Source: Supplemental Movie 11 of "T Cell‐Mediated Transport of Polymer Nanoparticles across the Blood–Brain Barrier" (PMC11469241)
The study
The authors attach 200 nm PEG-coated polystyrene nanoparticles to the surface of mouse activated effector/memory CD4+ T cells by thiol–maleimide coupling, and test these cells as possible carriers at the blood–brain barrier.

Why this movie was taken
It appears to belong to the live imaging of nanoparticle-decorated T cells on a TNF-α-stimulated monolayer of primary mouse brain microvascular endothelial cells in a flow chamber. Grey: transmitted light (differential interference contrast, according to the paper), showing T cells and endothelium. Green: BODIPY fluorescence of the nanoparticles. In this assay, T cells first settle at low shear (0.2 dyne/cm²) for 5 min, then flow is raised to 1.5 dyne/cm². White arrow: flow direction. A yellow arrow marks an object of interest in at least the last frame. Single panel; printed clock (min:sec) 00:00 to 30:00, 181 frames, about 10 s apart. Scale bar 30 µm.

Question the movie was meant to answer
How does a nanoparticle-carrying T cell behave on the endothelial monolayer under flow, and where are its nanoparticles over time?

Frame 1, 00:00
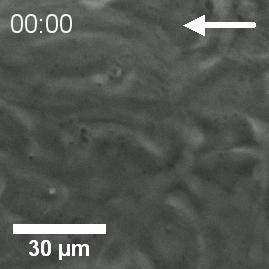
Brain microvascular endothelial cells form the floor of this chamber, a flat sheet standing in for the blood-facing wall of the blood–brain barrier. In the body, tight junctions between such cells restrict passage of solutes and particles, yet activated T cells can still cross. TNF-α puts the endothelium in an inflamed state; in other work this raises ICAM-1 and VCAM-1, which T-cell integrins LFA-1 and α4β1 bind. A T cell is normally captured, arrests, polarises and crawls, often against the flow, before crossing between or through endothelial cells. The experiment asks whether an effector/memory CD4+ T cell can do this with 200 nm particles coupled to its surface proteins, and whether it keeps that cargo as its membrane is remodelled during crawling.

At this moment the endothelium appears unoccupied. Broad, thinly spread cells with low curved ridges, probably cell margins and the swell over nuclei, fill the view without an obvious gap. No T cell can be made out: the small ring-like body and the bright dot are only about 2–3 µm across, too small for a whole lymphocyte, and are more likely endothelial granules or debris. No BODIPY signal is evident either, so no nanoparticle-carrying cell has visibly arrived here yet.

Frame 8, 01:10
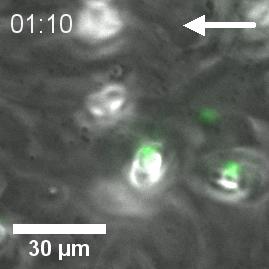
T cells are now reaching the inflamed endothelium, and at least one holds on. A nanoparticle-bearing T cell appears at about 00:20 and stays within a few micrometres of its landing site through 01:10, so adhesion is resisting the flow. Integrin binding to endothelial ICAM-1 or VCAM-1 probably provides this hold, although the movie labels neither. Its compact bright body gives way to a narrower core inside a broad halo, possibly early flattening, but a change in focus could look similar.

By 01:10 a second BODIPY-positive T cell has landed just downstream, while a nearby cell shows no obvious cargo. Other cells are blurred or change position between frames, and so are probably still drifting. The arrivals fit the low-shear settling phase.

BODIPY sits on the same side of both carriers. This could reflect clustered particles, but the shared direction also fits an offset between imaging channels. Neither cell has a clear crawling front or rear.

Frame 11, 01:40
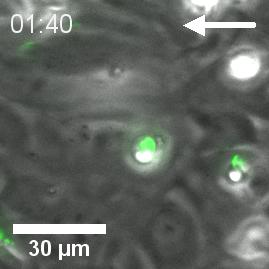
Adhesion is now sorting the T cells: the two nanoparticle carriers hold on while most of their neighbours are carried away. The cargo-free cell seen nearby at 01:10 is gone by 01:20, so it was passing or only briefly tethered, and other cells appear for a single frame. Such turnover is expected while weak, transient bonds are being tested during settling.

The upstream carrier barely moves, suggesting firm arrest. The downstream carrier stays within about 5 µm, but its BODIPY cluster shifts from one flank to the upstream edge by 01:20, then back over a rounder body by 01:40. This weakens my earlier suggestion of a fixed channel offset, at least for this cell. The loosely anchored cell may be pivoting and carrying its particles around; particle movement within the membrane, or replacement by another cell between frames, remains possible. Neither carrier shows sustained polarisation or directed crawling, and both sites retain BODIPY.

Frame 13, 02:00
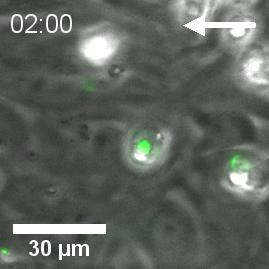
Both nanoparticle carriers are now firmly held, and the downstream one has probably gained anchorage. It stays within about 1 µm of its site, and its BODIPY cluster keeps to the same flank instead of swinging around as before, consistent with more integrin bonds restraining pivoting. The cluster looks more compact by 02:00; particles may be gathering, but a change in cell height or focus would look the same, so cargo loss cannot be inferred.

The upstream carrier keeps its particles while textured, rimmed material becomes clearer on its upstream side. This could be early spreading of its membrane, or a second T cell settling against it. Neither carrier crawls.

Delivery continues: unbound cells appear and vanish within 10 s, and two T cells newly seen upstream at 02:00 have yet to prove they adhere. BODIPY also persists at the downstream edge, possibly on a third held carrier. A faint BODIPY patch lies about 12 µm from a drifting cell, perhaps that cell's own cargo displaced by motion between channel exposures, or loose particles.

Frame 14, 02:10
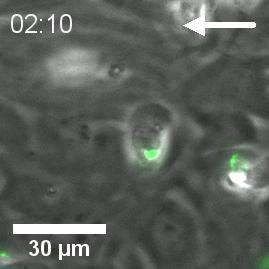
The downstream carrier has broken its symmetry, switching from a held, round cell to a polarised one. Within 10 s it spreads a broad, dark and therefore probably thin front across the flow, reaching about 6 µm past its former edge, while a brighter, thicker body remains opposite. Chemokine and integrin signals probably drive Rac- and Arp2/3-dependent actin growth at the front, with myosin contraction shaping the rear; a focus change may exaggerate the speed.

Its BODIPY cluster now lies at the trailing end, about 3 µm from its last position. In other migrating T cells, actin flow and ERM linkers gather surface glycoproteins in the uropod, so coupled particles may be swept there too. The cargo stays with the cell; sustained crawling is not yet shown.

The upstream carrier remains arrested with its BODIPY. Both T cells newly seen upstream at 02:00 are gone, so they did not adhere, and the faint BODIPY patch vanished too, favouring passing cargo or loose particles.

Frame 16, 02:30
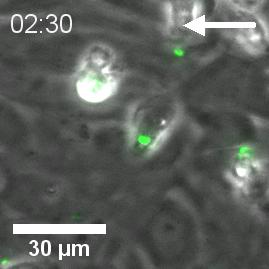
The downstream carrier now starts crawling, turning the polarity seen at 02:10 into movement of the whole cell. Its thin front gains about 2–3 µm and swings toward the upstream side, while its rear narrows and retracts by a similar distance, as expected when actin growth at the front is coupled to myosin contraction and adhesion release behind. Its BODIPY cluster advances about 5 µm in 20 s but stays in the rear half, so the nanoparticles travel with the cell. This fits the uropod idea, and the turn could begin the against-flow crawling known from other work, though 20 s is too short to tell.

The upstream carrier's body dims and becomes irregular, with textured material extending away from its BODIPY; early spreading is likely, but an overlapping second cell remains possible. Other T cells pass through at 02:20. By 02:30 another T cell has arrived with BODIPY scattered over its body, but one frame cannot establish arrest. An isolated BODIPY spot near the far-upper held cell cannot yet be assigned to it.

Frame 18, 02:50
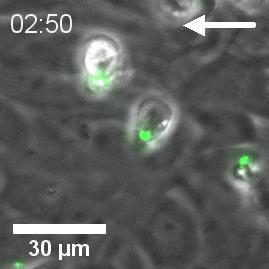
The newest carrier has arrested and is breaking symmetry. It holds for 20 s while its bright, thick body shifts from one end to the other and its outline advances about 2–3 µm across the flow. Its BODIPY hardly moves and so ends up behind the body, fitting a forming uropod that retains surface cargo, although cell rolling could look similar. A small ruffled projection persists on its upstream flank, probably actin-driven.

The downstream carrier has paused more than crawled: its rear draws in about 2 µm, carrying BODIPY along, but its upstream-pointing front rounds up, so the turn against flow is not sustained. The upstream carrier loses surrounding textured material, weakening my spreading idea, while its BODIPY moves about 3 µm over the body.

BODIPY at the downstream edge advances steadily, about 4–5 µm against the flow, so passive drift is unlikely; it probably rides on a crawling T cell that is barely visible. The isolated BODIPY spot disappears by 02:40 while the far-upper cell remains, so it was probably not firmly held there.

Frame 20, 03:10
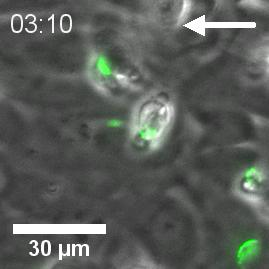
The newest carrier abruptly reorganises, probably redirecting its polarity against the flow. Its body stays tall and bright through 03:00, but by 03:10 it is lower and darker, with a ridged, ruffled extension reaching about 10 µm upstream from the compact BODIPY. Actin-driven spreading from the earlier side projection could explain this, although the bright body may have been a second, overlying cell that detached. The particles shift about 4 µm toward the former front, so the earlier polarity was not stable; they now lie opposite the new extension.

The upstream carrier, long arrested, moves about 5 µm across and slightly against the flow with BODIPY trailing, favouring active crawling over drag. The downstream carrier stays put, forming a small bleb-like bulge while its BODIPY broadens but remains at the rear.

The barely visible crawler keeps moving against the flow: its BODIPY gains a little more ground by 03:00 behind a thin, bright edge, then slips out of view by 03:10, so it has moved on rather than detached. A small new spot beside the downstream carrier could be shed or passing cargo; a large BODIPY crescent farther upstream probably marks a newly arrived cell. One frame settles neither.

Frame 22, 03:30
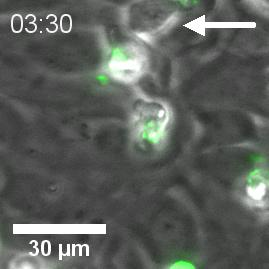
The newest carrier now holds the direction it chose at 03:10, and is probably crawling against the flow. Its BODIPY cluster advances about 6 µm upstream and across in 20 s, while dark, probably thin lobes spread ahead of it up to the downstream carrier. This fits an actin-driven front pulling forward a body whose cargo stays at the rear. The bright, round body over it at 03:30 may be this cell rising as it contracts, or a second cell landing on it.

The downstream carrier shortens without leaving its site. Its bulge vanishes and another appears on the opposite flank, fitting transient protrusion, while its BODIPY compacts, then breaks into granules.

The upstream carrier advances only about 2 µm before a bright, probably taller body reappears, so its crawling is not sustained.

The BODIPY crescent probably marked a cell carried about 20 µm downstream, then slowed or caught. Small patches keep changing place among passing cells, so shedding from the carriers remains unproven.

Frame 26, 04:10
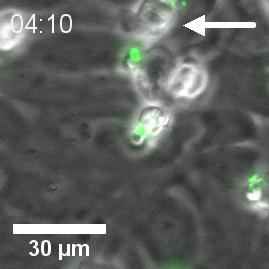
The newest carrier has settled into a clearer migrating shape, with a thin body ahead and its nanoparticles gathered on a rear knob. The bright, round body disappears within 10 s while the dark, ridged sheet persists, so it was probably a passing cell rather than the carrier rising in contraction. The carrier's BODIPY advances about 5 µm against the flow, condensing onto a small bright bulge behind the spread body. This strengthens the uropod idea: myosin-driven contraction probably moves the rear while rearward actin flow holds surface cargo there.

The downstream carrier reorients without travelling. Its body narrows, and BODIPY shifts about 3–4 µm to the downstream pole beside a small bead, probably a uropod or bleb. Its domed opposite end now faces partly upstream.

The upstream carrier stays arrested with its BODIPY. The barely visible crawler returns at 03:40, its BODIPY about 10 µm farther against the flow than at 03:00 and still advancing behind a low body, which supports active crawling. A round T cell without evident cargo appears beside the newest carrier at 04:10; its adhesion is untested. Isolated BODIPY spots away from held cells each last one frame, favouring passing cargo but leaving shedding possible.

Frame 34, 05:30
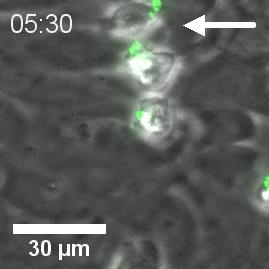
The adherent carriers now probably face higher flow. Unbound T cells keep passing until 05:00, then none appears by 05:30; in a comparable assay, raising shear to this level washed unbound T cells away [PMC3560242], although a dwindling supply would look the same. All four carriers remain, consistent with integrin bonds strong enough to hold. The upstream carrier, which I called arrested, moves gradually about 4 µm against the flow with its BODIPY, so active traction is more likely than drift. Beside the newest carrier, a partly visible cell moves about 7 µm the other way. Its body is flat and its particles trail, which suggests crawling with the flow, although drag could add to this.

The newest carrier keeps its cargo-bearing rear nearly in place behind a broad, curved front. The brightness that flares over it at 04:40 is probably rounding or a passing cell.

The downstream carrier loses its bead and rounds up, then lowers and spreads after 05:00. Its BODIPY slides about 5 µm across the flow along the downstream flank, probably as the cortex rotates or reorganises. The cargo-free neighbour has gone, having never adhered.

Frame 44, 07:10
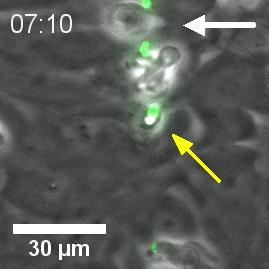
The downstream carrier, now marked by the arrow, has probably begun diapedesis. Its bright body stays broad until 06:00, then shrinks from about 8 to 4 µm by 07:10, while a smooth, dark area becomes clearer on its upstream side. In a similar phase-contrast flow assay, T cells look bright on top of the endothelium and dark beneath it [PMC3560242], so actin-driven protrusions may be carrying the cell body through while a contracting uropod remains above. Thin spreading over the surface remains possible. BODIPY moves about 5 µm upstream and stays on this remaining knob; it is hard to separate from the glare at 06:50 but distinct again at 07:10, so cargo is retained, probably still on the luminal side.

The newest carrier rounds up, then flattens by 06:20 into a lobed body with a persistent round bulge upstream and BODIPY opposite. A partly visible cell crawls steadily about 8 µm against the flow from 05:50, with BODIPY at its rear. The upstream carrier creeps on against the flow until only a faint rim is left in view at 05:50, so it probably left by crawling; a detached cell would have been swept the other way. Unbound cells are still absent, supporting the rise in flow.

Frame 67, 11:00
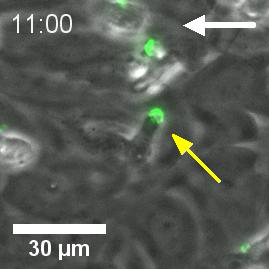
The arrowed carrier has probably moved most of its body beneath the endothelium, strengthening the case for diapedesis. From 07:50, granular dark protrusions spread out on the downstream flank and across the flow, while the bright knob shrinks from 09:00 and gives way to a dark spot by 09:40. By 11:00 a dark band about 10 µm long runs from the entry site between bright ridges, probably raised endothelium or cell margins. The smooth upstream area fades instead of expanding, so it was probably not the advancing front I suggested.

BODIPY stays within about 4 µm, forming a cap at the band's trailing end. The uropod thus retains its cargo through the main shape change, but without depth information the particles may still be luminal.

The newest carrier loses its round bulge by 08:30, leaving persistent ridges; it could also be crossing, though its BODIPY remains nearby. The partly visible cell crawls about 29 µm against flow with cargo trailing, roughly 7–8 µm per minute, so active locomotion withstands the shear. Another T cell enters at the downstream edge and advances about 9 µm against the flow, with BODIPY on its flank by 11:00, so it too is a crawling carrier.

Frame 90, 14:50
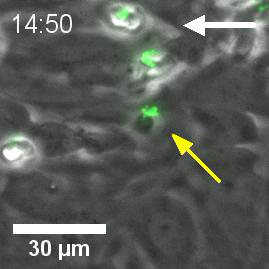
The arrowed carrier now probably crawls beneath the endothelium, leaving its cargo-bearing rear at the crossing site. Its granular dark body advances about 10–15 µm downstream, bordered by bright ridges that shift with it and are probably lifted endothelium. The band I measured at 11:00 was thus only the trailing part of a longer cell. A tail stretches back to the dark spot beside the particles and thins by 13:00; by 13:30–14:10 the link is hard to follow, so the tail may be narrowing or separating.

BODIPY shifts only about 2 µm, and its smooth cap becomes ragged from 13:30. Front traction may be straining a uropod held by the narrow pore or remaining adhesions. The particles are therefore not following the body across; delayed retraction and shedding both remain possible.

The newest carrier flares bright at 13:00–13:30, then flattens while its BODIPY spreads, without clear crossing. The against-flow crawler leaves view by 13:30.

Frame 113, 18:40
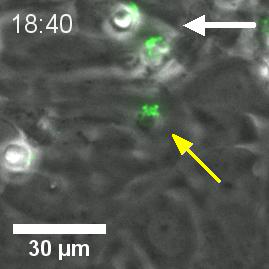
The arrowed T cell has probably separated from most of its nanoparticles. Its granular body keeps crawling while BODIPY stays within about 1 µm of the crossing site. The body's trailing edge recedes about 15–20 µm downstream, slowly until 16:10 and then faster, and by 17:20 the cell also veers across the flow. The bright ridges flatten behind it, as expected if the endothelium settles once the cell passes beneath.

No tail now links the two, so the delayed retraction I left open looks unlikely. Forward traction probably broke a trapped uropod, leaving a cargo-bearing membrane fragment, although particles could have been stripped off alone. The dark spot beside them fades, perhaps as the remnant shrinks or the pore closes. A faint BODIPY speck, only a few per cent as bright overall as the stationary cluster, moves about 10 µm downstream with the body's rear between 16:00 and 18:00, so a little cargo may have crossed.

The newest carrier spreads, then regathers its BODIPY, moving it about 4 µm across the flow. The far-upper carrier's BODIPY swings to its upstream side, so cargo stays with the surface cells.

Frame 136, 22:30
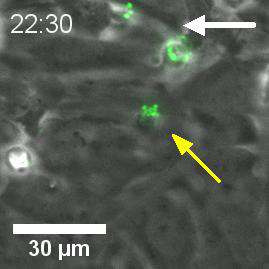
The arrowed T cell's cargo now behaves as an abandoned remnant. Its BODIPY cluster keeps nearly the same shape and stays within about 1 µm of the crossing site for almost four minutes, while the granular cell body remains far downstream and shifts a few micrometres across the flow. A live uropod would be expected to keep reshaping, so these particles probably sit on a detached membrane fragment anchored to the endothelium firmly enough to resist shear. A faint BODIPY speck stays beside the ridge behind the granular body and moves with it about 3 µm downstream from 19:20 to 22:30, modestly supporting my suggestion that a little cargo crossed.

The newest carrier, by contrast, moves its BODIPY about 7 µm against the flow in short steps spread through the interval. The cluster condenses, then reopens into a ring over the body, while a thin sheet becomes clear upstream by 20:40, perhaps its leading lamella or a raised endothelial margin. Surface crawling thus retains cargo.

The far-upper carrier loses its round, bright body by 20:40 while BODIPY stays close by, so it has probably flattened; crossing is unproven.

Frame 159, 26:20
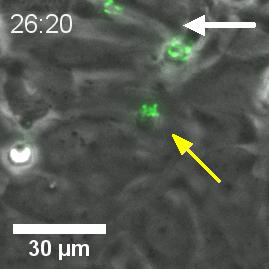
The abandoned cargo persists while the crossed T cell probably keeps moving beneath the endothelium. The arrowed BODIPY cluster holds its site and jagged outline for nearly four minutes, strengthening the detached-remnant explanation. Far downstream, the granular body stays active: around 25:00 the bright ridge behind it changes from a short crescent into long borders, probably endothelium lifting and resettling as the cell shifts beneath. Faint BODIPY near the ridge appears about 4–5 µm farther downstream, on or beside a small dark knob by 26:20. This could be the rear with a trace of crossed cargo, though the adjacent rounded cell confuses ownership.

The newest carrier has stalled. Its BODIPY ring repeatedly rearranges with little net travel, fitting continuing cortical activity without productive traction. The sheet ahead persists as long curved edges beyond the cell, so it is more likely an endothelial margin than a lamella.

The far-upper carrier's BODIPY moves about 5 µm downstream, mostly by 23:50; crawling or drag could explain this.

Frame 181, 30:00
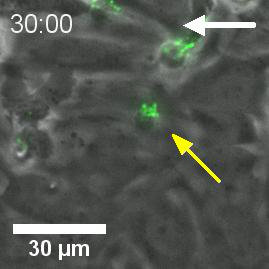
A second T cell now probably begins diapedesis beside the one that crossed. The rounded neighbour's bright body shrinks from about 7 to 3 µm, mainly after 27:30, while a dark rim on its upstream flank grows into a granular lobe by 30:00. The arrowed carrier flattened much like this as it crossed, though spreading over the surface could look similar. BODIPY gathers over the remaining bright knob, so this cell also carries particles and probably still holds them at its rear.

A separate faint BODIPY speck stays on the crossed cell's dark knob, which eases the ownership doubt and supports a trace of cargo having crossed. The arrowed cluster has not moved: most of that cell's particles remain at the entry site, probably on a membrane remnant, though without depth data or a membrane label their exact location is unproven.

The newest carrier's BODIPY ring opens into streaks on its upstream side without net travel, and the far-upper carrier's BODIPY stretches downstream, so both surface cells keep their cargo while their cortex remodels.

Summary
Inflamed brain endothelium captures circulating T cells, probably through integrins binding ICAM-1 and VCAM-1. Adherent cells then polarise, crawl and sometimes cross. Carriers landed from 00:20, while most neighbours passed by or detached. By 02:10 the future arrowed cell had a thin front, with its BODIPY-labelled nanoparticles at the rear; it then reshaped repeatedly with little travel. Unbound cells stopped passing after 05:00, the probable flow increase. All four carriers remained at 05:30; one then crawled out of view upstream, and a partly visible carrier crawled about 29 µm against flow between 07:10 and 11:00.

From about 06:00 the arrowed cell's bright body shrank while granular dark protrusions spread from 07:50, probably beneath the endothelium. Its body advanced downstream by 14:50, but most BODIPY stayed at the entry site. By 18:40 no tail linked them, so traction had probably broken a trapped uropod. The cluster remained there to 30:00, when a neighbouring carrier was possibly starting to cross. Carriers that stayed on the surface kept their particles while reshaping.

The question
The movie answers this partly. A nanoparticle-bearing T cell can adhere, polarise and resist flow, and it probably crosses. Its particles ride at the rear during surface migration (02:10, 04:10), then mostly stay behind when the body moves away (07:10 to 18:40). The stationary arrowed cluster at 14:50 and 30:00 shows this separation most clearly. Crossing is inferred from loss of brightness and the dark, granular body, the usual sign in similar phase-contrast assays [PMC3560242], since there is no depth information or endothelial label. The cluster's side of the barrier, and whether membrane surrounds it, are therefore unknown. A faint speck near the crossed cell (16:00–18:00, 19:20–30:00, intermittently), carrying a few per cent of the cluster's signal, suggests a little cargo travelled with it. Supplemental Movie 10 of the same study shows a similar separation: a dark cell moves off while its BODIPY cluster stays behind. Two such cases show that this recurs but cannot give a frequency.

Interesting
1. Particles collect at the rear within seconds of polarisation (02:10) and again on a knob at 04:10. Actin flow and ERM-linked glycoproteins may sweep them there, placing cargo on the last part to cross; ezrin is needed for efficient gathering of the glycoprotein PSGL-1 in T-cell uropods [PMC3619129]. I am fairly sure of the position, less of the mechanism. Test with ERM or CD44 labels, actin or myosin inhibitors, and particles coupled to a protein that avoids the uropod.

2. The abandoned cluster resists flow for about sixteen minutes, staying within about 1 µm from 14:00 to 30:00 with little loss of signal. It may sit on a T-cell membrane fragment that could itself deliver material to endothelium. Its persistence is clear; its nature is uncertain. Test with T-cell membrane dye, endothelial junction labels, confocal depth imaging and correlative electron microscopy, comparing cells without particles.

3. Carriers on the same endothelium move in opposite directions: one crawls about 29 µm against flow (07:10–11:00), while the far-upper carrier travels about 18 µm with it (04:10–11:00), cargo trailing upstream. On purified ligands, T cells crawl upstream on ICAM-1 and downstream on VCAM-1 alone [PMC6527389], so the two may differ in integrin use, although drag could move the second. Confidence is low, with few cells. Test by tracking many cells while blocking LFA-1 or α4β1, and with flow reversed or stopped; the crossed body's downstream travel should be tested the same way.

